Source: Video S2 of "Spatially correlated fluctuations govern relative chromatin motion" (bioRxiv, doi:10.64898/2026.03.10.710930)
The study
The authors track pairs of DNA loci in living fruit fly embryos and mouse embryonic stem cells, and compare their relative motion with polymer simulations, to ask whether the two loci of a pair move independently.

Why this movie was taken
It shows the raw imaging used to follow two loci on separate chromosomes, the two allelic copies of the gene Krüppel (Kr). One copy carries MS2 stem loops and the other MS2-PP7 stem loops; such loops are transcribed into RNA and bound by fluorescent coat proteins. The embryo is in nuclear cycle 14, with no drug treatment mentioned. Two-photon imaging, single panel: a maximum intensity projection with the 920 nm and 1045 nm excitation channels merged (red and green/yellow; the available text does not say which colour is which channel). Stacks of 12 planes, 1 µm apart, about every 10 s; the printed clock runs from 0 to 52.80 min. Scale bar 10 µm.

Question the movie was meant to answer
When and where in the field can the labelled gene copies be detected during this cycle, and how do they and the nuclei change over time?

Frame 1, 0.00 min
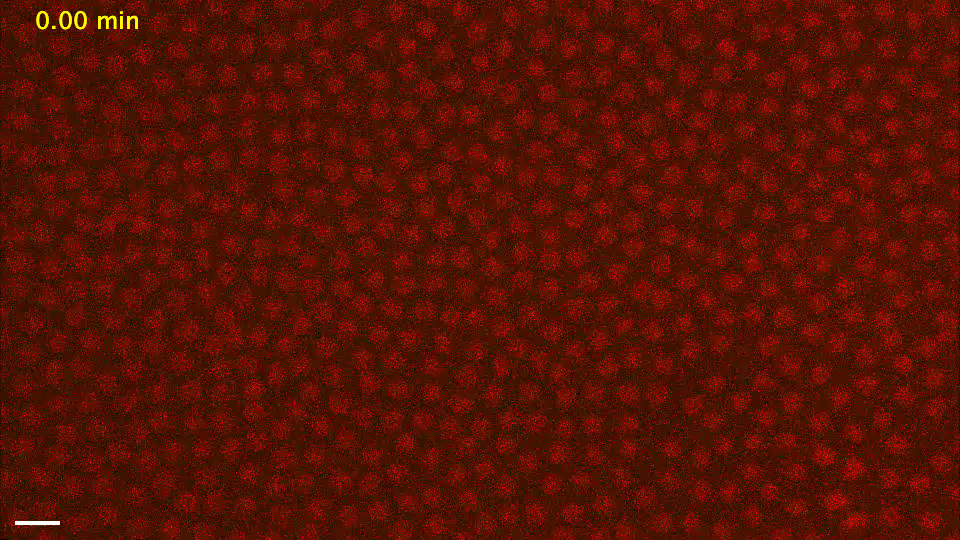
The fly embryo is at this stage a syncytium: one layer of nuclei beneath a shared surface, about to be partitioned into cells during the long interphase of cycle 14. Each nucleus carries two copies of Krüppel, a gap gene known to be switched on by maternal and gap-protein gradients in a band across the middle of the embryo. Here one homologue carries MS2 loops and the other MS2-PP7. As polymerases transcribe a copy, coat proteins bind the nascent RNA and should gather into a spot at the gene. A spot therefore marks a transcribing locus, and a silent copy stays invisible. Following both spots in one nucleus asks whether loci on separate chromosomes move independently.

At clock zero the nuclei form a dense, fairly regular array, small and roughly 6–7 µm apart, as expected soon after the thirteenth division. They are rounded and diffuse, with no condensed chromosomes or spindle-like figures, so they are probably in early interphase. Their faint signal could be a nuclear marker or free coat protein; the background does not say which. No nucleus shows a convincing spot above the noise, so Krüppel transcription has probably not resumed after mitosis, although weak nascent signal could be missed.

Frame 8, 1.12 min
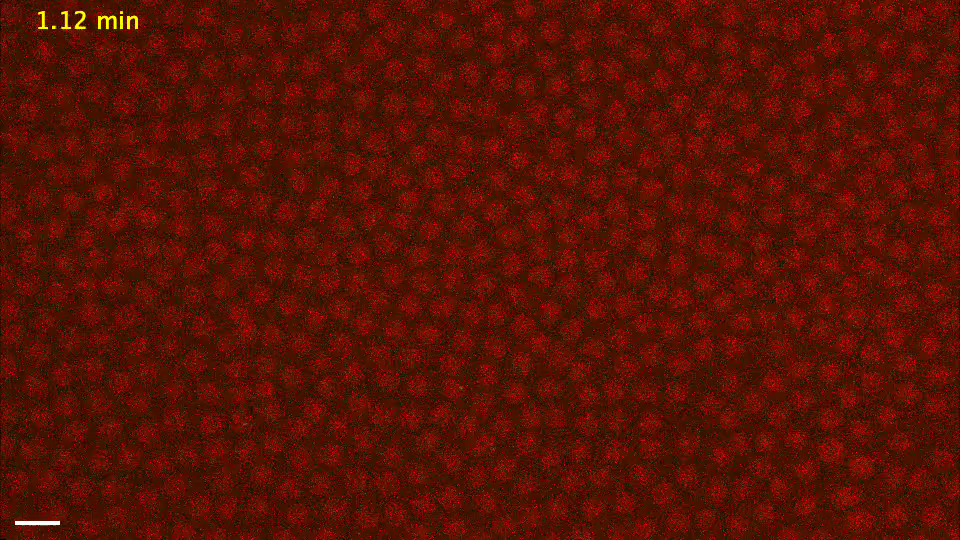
The nuclei are probably still rebuilding after mitosis. Over this minute they become about 5% broader and more evenly filled, while their number and spacing hold. In other early fly embryos, newly formed nuclei swell as chromatin decondenses and proteins are imported through the new envelope, and that would explain this change. The layer as a whole also glides 2–3 µm across the field, less at one end, so neighbours move together rather than rearranging; this is probably residual cortical flow after the division.

Krüppel remains undetectable in nearly all nuclei. One faint point near the middle of the field appears in about the same place in the last two time points, so it may be a first transcribing copy. Its persistence argues against a single noise pixel, but it is too weak to settle. If real, it means a few polymerases have begun making loop-bearing RNA at one allele, while the others have too little nascent RNA, or none, to be seen. No nucleus yet shows both copies.

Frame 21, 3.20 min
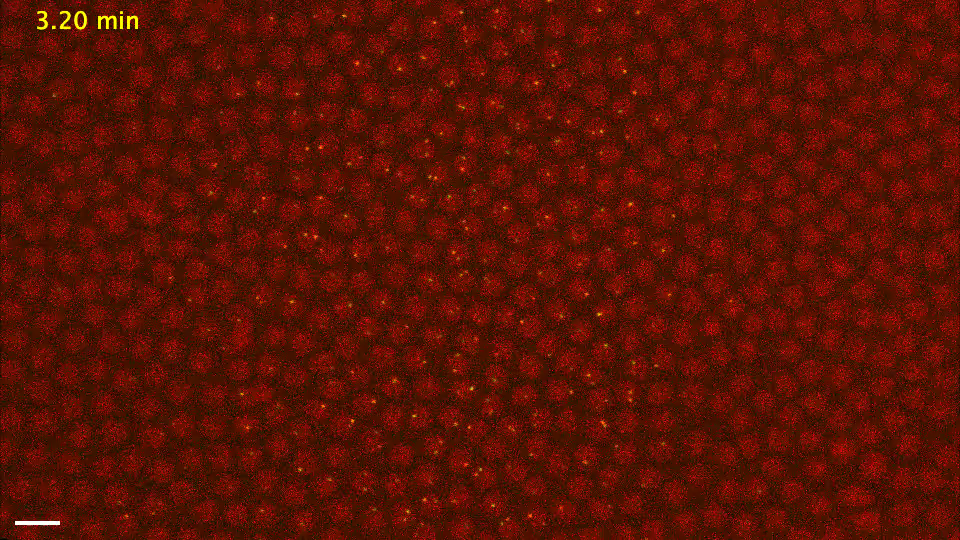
Krüppel switches on across a broad band of nuclei about 90–100 µm wide, while nuclei on either side stay mostly silent. A few spots emerge by about 1.5–1.8 min, and from 2.2 min they multiply and brighten. The faint early point persists and strengthens, so it was very probably a real transcribing copy. Such near-synchronous onset suggests that the exit from mitosis sets the timing, while maternal and gap proteins probably decide which nuclei respond. One edge of the band is fairly abrupt; the other has scattered active nuclei beyond it.

Individual spots hold their place within nuclei as they brighten, as expected if polymerases keep loading and each gene accumulates nascent RNA. Some nuclei now show two separated spots, probably the two alleles, though sister chromatids could also split a spot. Many show only one, so the other copy may be silent, late or too faint. The nuclei also keep swelling modestly, consistent with continuing import and decondensation.

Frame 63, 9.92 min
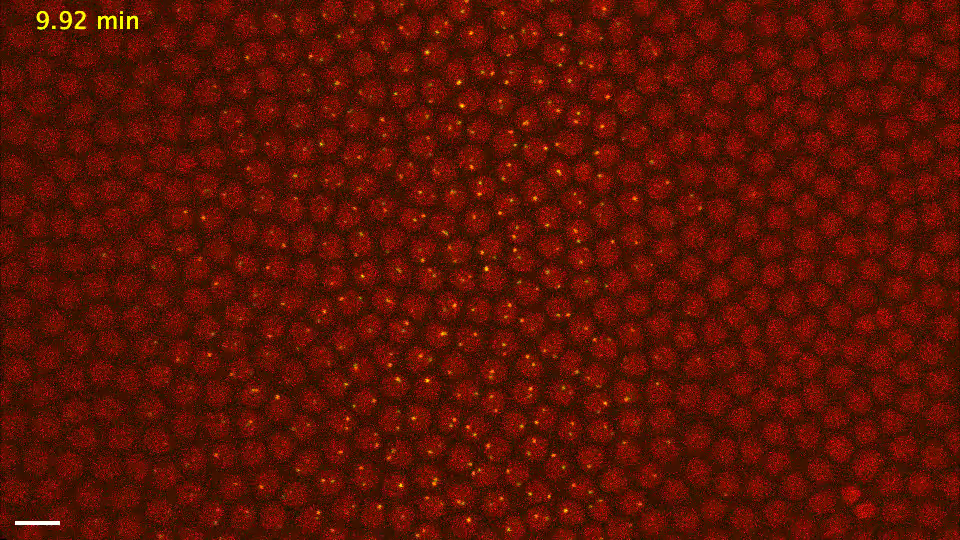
Krüppel transcription fills in across the band and then settles toward sustained output. Most of the gain comes by about 4.3–5.4 min, when spots become more numerous and brighter. Brightness then levels off, while visible copies still rise by about a fifth to 9.9 min. Much of that late gain is on the gradual flank, where the outermost active copies nearly double, so regulation is still permissive there. A plateau in brightness is expected once polymerases cover the gene and finished RNAs leave about as fast as new ones start, with bursting probably adding the fluctuations of individual spots. The other flank still ends within a few nuclei.

About two thirds of core nuclei now show two spots, typically about 2.6 µm apart in projection, so the alleles are commonly active together but not closely paired. Spots differ in the balance of the two channels, as expected if only the MS2-PP7 copy binds both coat proteins.

The nuclei look rounder and better outlined, probably through continued import and retention of fluorescent protein. Outside the band, two adjacent, unusually bright bodies become compact, smaller than their neighbours; they may be abnormal sister nuclei from a faulty division.

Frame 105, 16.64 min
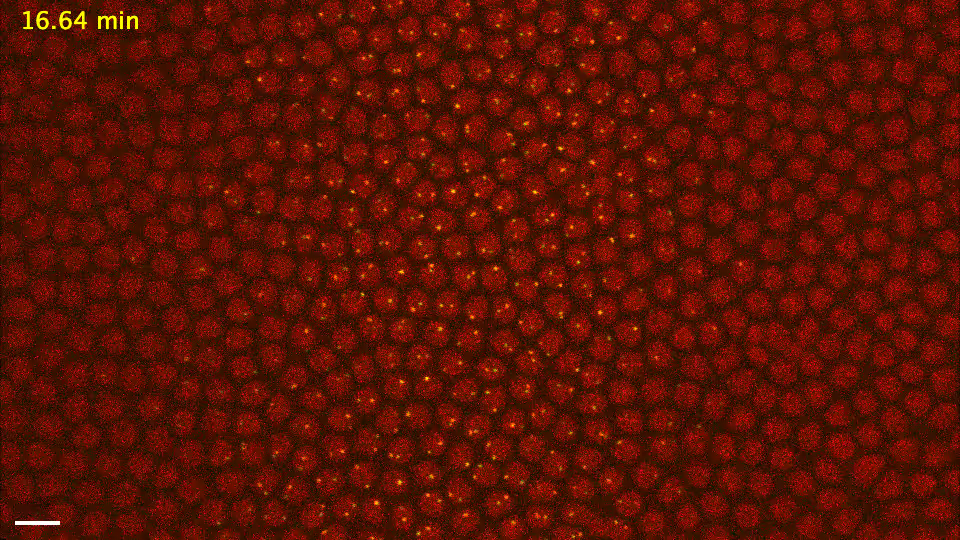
Krüppel transcription holds at a sustained level while its domain is reshaped at the edges. The core stays densely active, with spots fluctuating rather than rising together. On the gradual flank, outlying spots hold until about 13 min, then become sparser. Beyond the sharper flank, scattered nuclei gain spots, mainly from about 13–14 min. The gain remains when spots are placed relative to the drifting nuclei, so previously silent rows are truly recruited. The gap-protein inputs are probably still being refined, making repression stronger on one side and activation more permissive on the other.

About 70% of core nuclei show two spots, mostly 1.5–4 µm apart, so both alleles remain active and mostly unpaired. In other fly embryos, pairing rises only gradually from this stage onward and is very stable once formed (PMC8294847).

The nuclei neither divide nor swell obviously further, as expected in a long interphase. Of the two bright bodies, one shrinks and vanishes by about 13 min and the other by about 16 min, while neighbours keep their size. They therefore did not expand into normal nuclei; they probably sank out of the layer, as defective nuclei do in fly embryos (nuclear fallout), though depth cannot be read in a projection.

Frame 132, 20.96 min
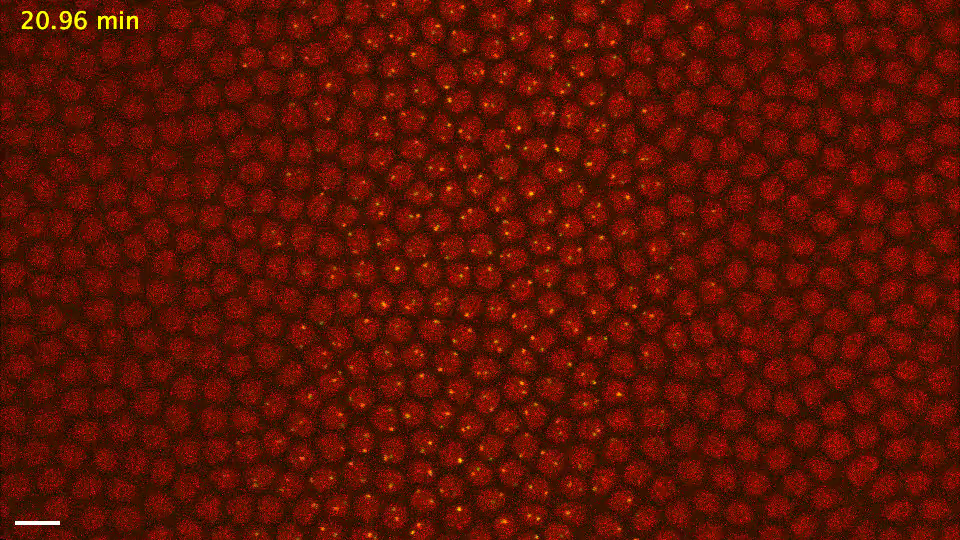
The embryo is narrowing the Krüppel domain from its gradual flank, while the core keeps transcribing. The scattered active nuclei there, already thinning earlier, lose most of their spots over these four minutes, leaving a dense band roughly 70–75 µm wide. A spot fades when polymerases stop loading and those on the gene finish, so these alleles have probably been shut off by increasing repression from neighbouring gap proteins, or by weakening activation. Drift alone would shift both flanks together, yet the sharper flank does not retreat.

Nuclei beyond that flank switch on only intermittently: one isolated allele stays visible until about 18 min and then fades, while weak spots appear in others. This suggests occasional bursts at a permissive border rather than steady recruitment.

Core spots flicker and look slightly weaker overall, perhaps an early decline in loading, though bleaching or depth could contribute. Many nuclei still show two separate alleles; nuclear size and packing barely change.

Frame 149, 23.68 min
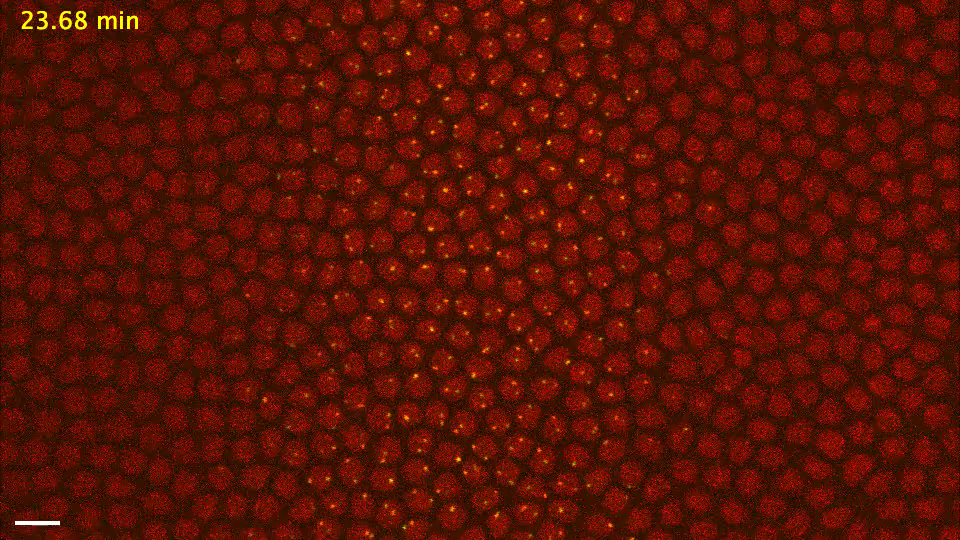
Krüppel transcription stays active in the core, but nuclei just outside the sharper flank now lose copies. In the outermost rows, visible spots fall from about 14 to 6 in under three minutes, while the gradual flank changes little. The nuclei there drift inward by only about 1 µm and the loss remains relative to them, so these alleles probably stopped loading polymerases, and the earlier recruitment of these rows was temporary. In the core, spot number and brightness hold, with several bright loci persisting while neighbours dim or recover, consistent with repeated polymerase loading at each allele.

Against this loss, one nucleus beyond the sharper flank gains a clear spot at about 22.4 min and keeps it, weaker, to the end. A nearby allele appears by 21.4 min and later dims. These lone nuclei show that the gene can still fire there, probably as infrequent bursts. The gradual flank also keeps a few isolated active copies, but nuclei there look dimmer, so weak spots may be missed.

Many core nuclei still show two spots micrometres apart, with no sign of general allele pairing.

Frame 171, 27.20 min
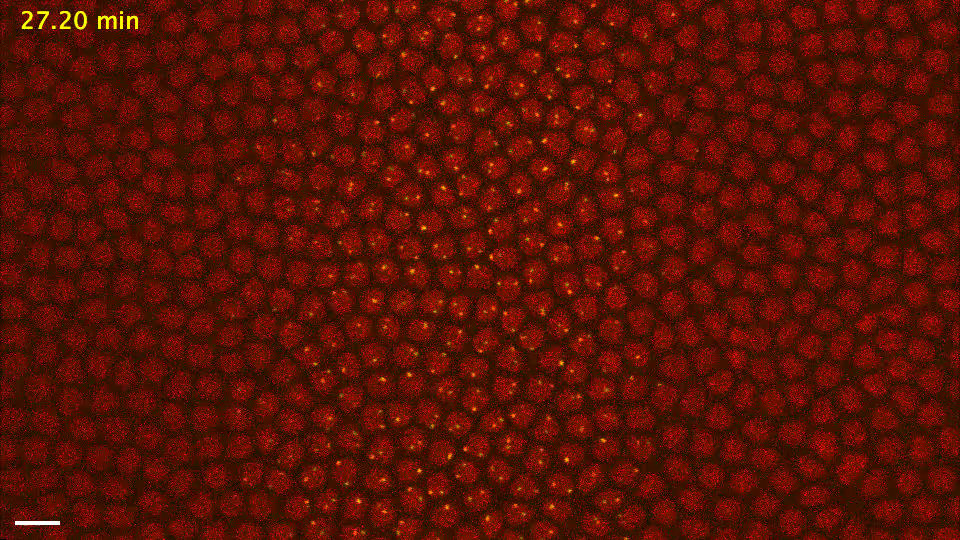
The Krüppel domain holds its position while its sharper border becomes tidier, so regulation there now seems to be silencing the last nuclei at the margin. The lone nucleus beyond that flank loses its spot by about 24.8 min, too brief to suggest stable recruitment and in keeping with an isolated burst. Along the middle of this border, the outermost active nuclei also show fewer and weaker spots by the end, a retreat of about one nucleus at most. A few alleles farther along still fire, and the nuclear layer drifts by only 1–2 µm, so this may be the start of narrowing here or a fluctuation in bursting.

In the core, two neighbouring nuclei keep bright loci through almost the whole interval while others flicker. Output therefore remains sustained, with polymerases probably being reloaded to replace those that finish. Many nuclei still show two well-separated spots, so the alleles have not generally paired. Nuclear size and packing barely change.

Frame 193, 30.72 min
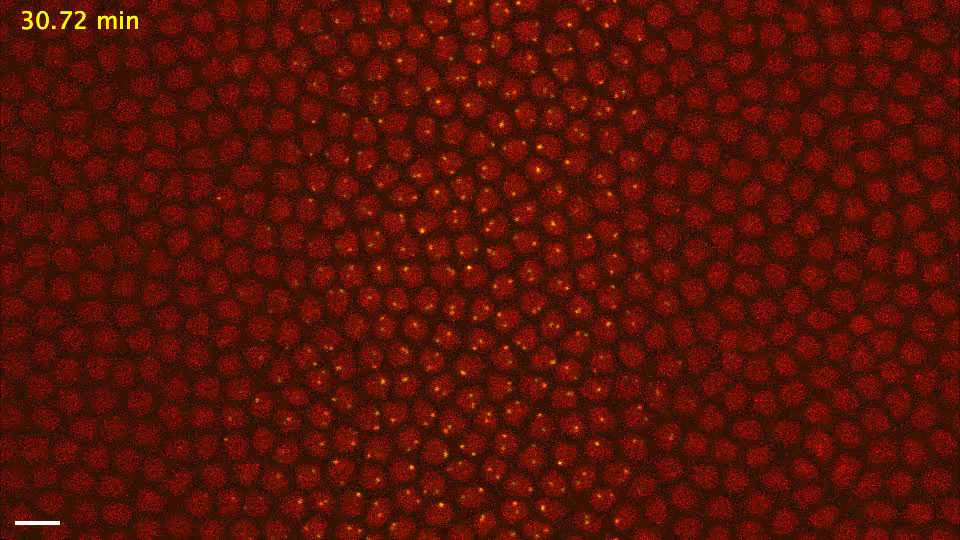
The embryo keeps Krüppel running across the same band, and the sharper border begins to regain active copies. In the rows at and just beyond it, visible spots rise from about 27 to 38, although the nuclei there drift slightly inward, so the slight retreat noted last time was a fluctuation rather than the start of narrowing. Just beyond the border, one allele becomes clear by about 28.3 min, is brightest around 29–30 min and is weaker by the end. A second fires only until about 28.3 min, and a third for roughly a minute after 29 min. Such staggered activity probably reflects bursts where activation only just overcomes repression. Beyond the gradual flank, a lone allele is likewise visible from about 30.1 min.

In the core, several alleles that were bright at the start are still bright, and many nuclei show two separated spots, so loading continues and pairing is not general. Nuclei look slightly smaller and less round in outline, most clearly on the gradual side; elongation along the apical–basal axis, known during cellularization, could explain this.

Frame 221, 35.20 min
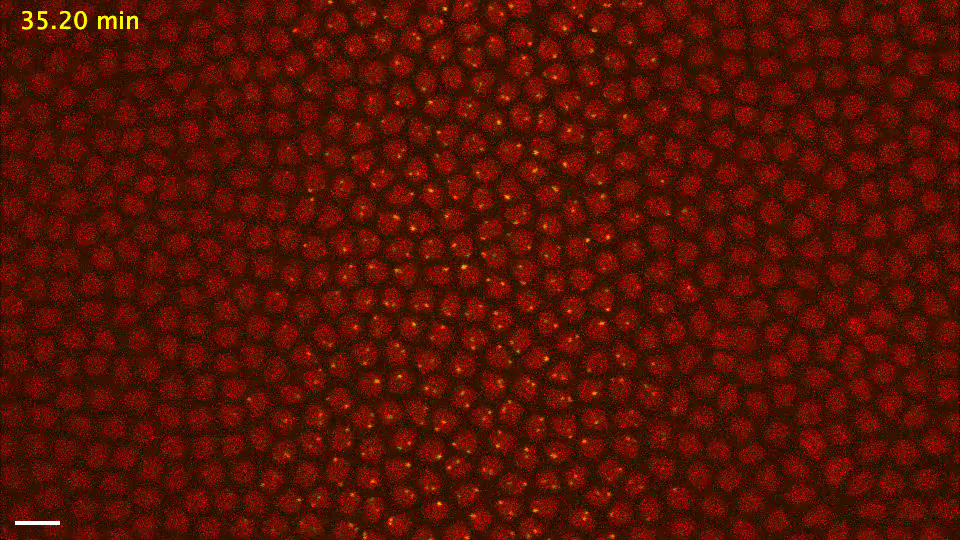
Regulation at the sharper border now lets more Krüppel copies fire, and for longer. In nuclei one to three rows beyond the band, one allele is visible from about 32.2 min, another from about 33 min and a third from about 33.8 min; overall, active copies there double, to about 17. The nuclear layer drifts by only about 1 µm, not outward, so drift cannot explain them. Persistence over 1.5–3 minutes suggests repeated polymerase loading, probably because activation has gained slightly on repression there. Most neighbours stay silent, so this is sparse recruitment or a cluster of longer bursts, not a moved border.

The gradual flank does the opposite and starts to thin: the lone allele seen last time is gone by the end, and its outer rows lose about a fifth of their copies. Core nuclei keep as many spots as before, about 65% of them with two separated alleles, but the spots are roughly a tenth dimmer, the first sign of falling loading, unless depth or bleaching is responsible. Nuclei are about 3% narrower than at 30.7 min, so the slimming continues, probably as they lengthen along the apical–basal axis.

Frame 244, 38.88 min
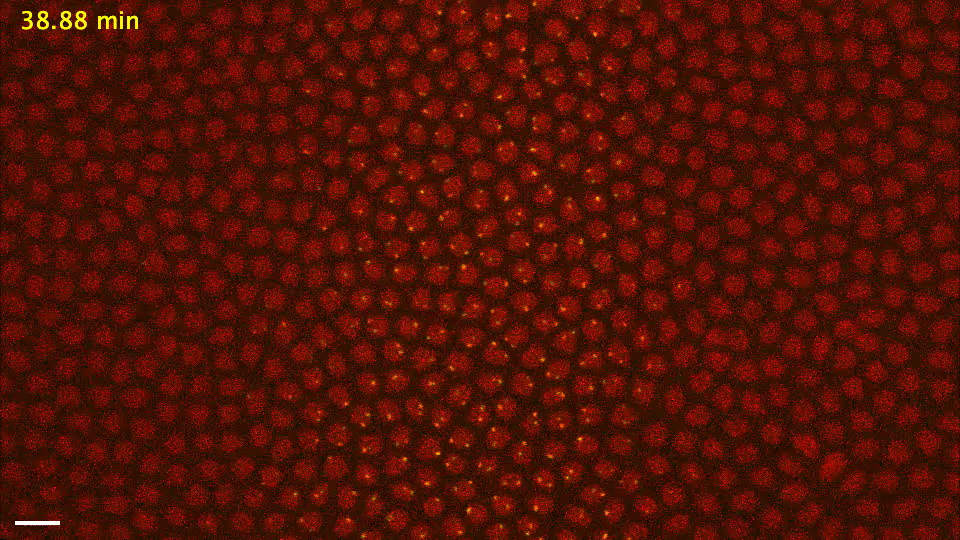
The Krüppel domain begins a marked retreat from its gradual flank. Over these minutes the flank loses roughly a third of its visible copies along its whole length, and the edge of the dense band moves inward by about 9 µm. The nuclei there hardly drift, so their alleles have probably stopped loading polymerases as repression strengthens or activation weakens.

Activity beyond the sharper border also subsides, so the alleles that came on last time look more like a cluster of long bursts than lasting recruitment. One fades after about 35.8 min. A neighbour closer to the band is clearest around 37–37.6 min and is barely visible by the end. A third keeps firing throughout. The rows at the border itself keep their copies, so the loss is not a uniform fading across the band.

The core still transcribes, with about a tenth fewer spots and slightly dimmer ones; over half of its nuclei keep two separated alleles. Nuclei narrow by another 5% or so while their contrast against the cytoplasm holds, which fits continued apical–basal elongation better than noise. Nuclei on the sharper side also move about 1 µm toward the band, packing the layer more tightly.

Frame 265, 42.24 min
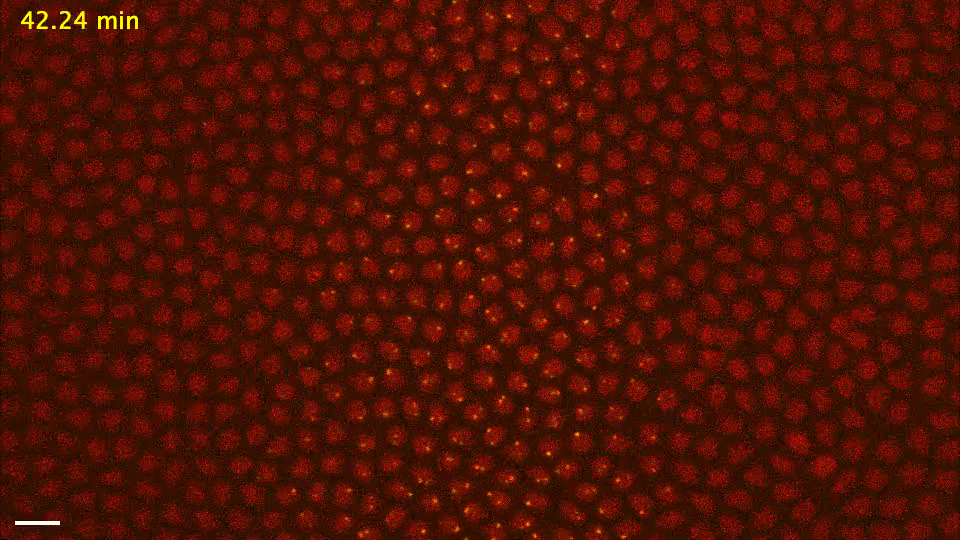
The retreat of Krüppel transcription from the gradual flank continues and the core itself now weakens. The flank loses about another third of its copies, the edge of the dense band moving inward a few more micrometres, while the nuclei there hardly move. In the core, visible spots fall by about 15% and those left are roughly a tenth dimmer; only about 40% of core nuclei now show two spots, down from over half. Nuclear signal and contrast scarcely change, so bleaching of the whole field is an unlikely full explanation. Reduced loading is more likely, although nuclei moving deeper could hide faint loci. Gap-gene RNA is known to be down-regulated late in this stage (PMC1794437).

Beyond the sharper border, the allele that fired through the previous interval is still bright until about 40.0 min, then weakens by 40.5 min and stays barely detectable. Loss within a minute fits polymerases finishing after loading stops. Other copies at this margin keep firing, some into the end, so the border remains permissive.

Nuclei narrow by at least another 3–5%, and those on the sharper side move about 2 µm toward the band, so the layer becomes more crowded along this axis.

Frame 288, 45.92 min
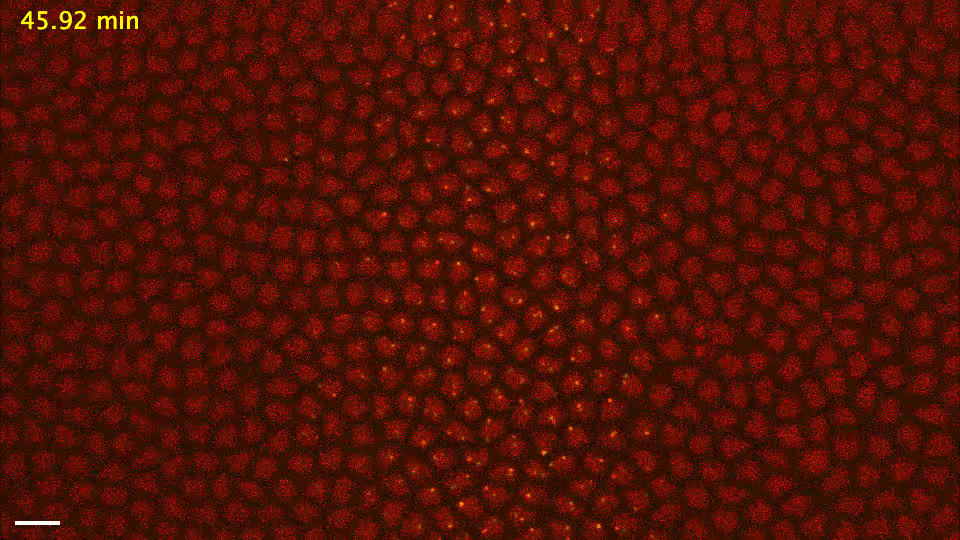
The embryo narrows Krüppel transcription further from the gradual flank, continuing a retreat already under way. About half of the copies left on that flank are lost, leaving active nuclei across roughly 60 µm, with a densely active strip of about 45 µm. The nuclear layer barely drifts there, so these alleles have probably stopped loading polymerases as repression strengthens or activation weakens. In the core, spots again become fewer and about a tenth dimmer, supporting a real late decline in output, though increasing depth could hide faint loci. About a third of core nuclei still show two separated alleles.

The sharper border changes less and remains leaky: the copy firing there at the start fades by about 44.6 min, while another appears farther along and persists to the end.

The nuclei stop narrowing and become slightly broader, less round and more closely apposed, mostly after about 44 min, with no sign of division. Crowding contributes, because nuclei on the sharper side keep moving about 2 µm toward the band. Late cellularization or early tissue movements could be deforming the nuclei.

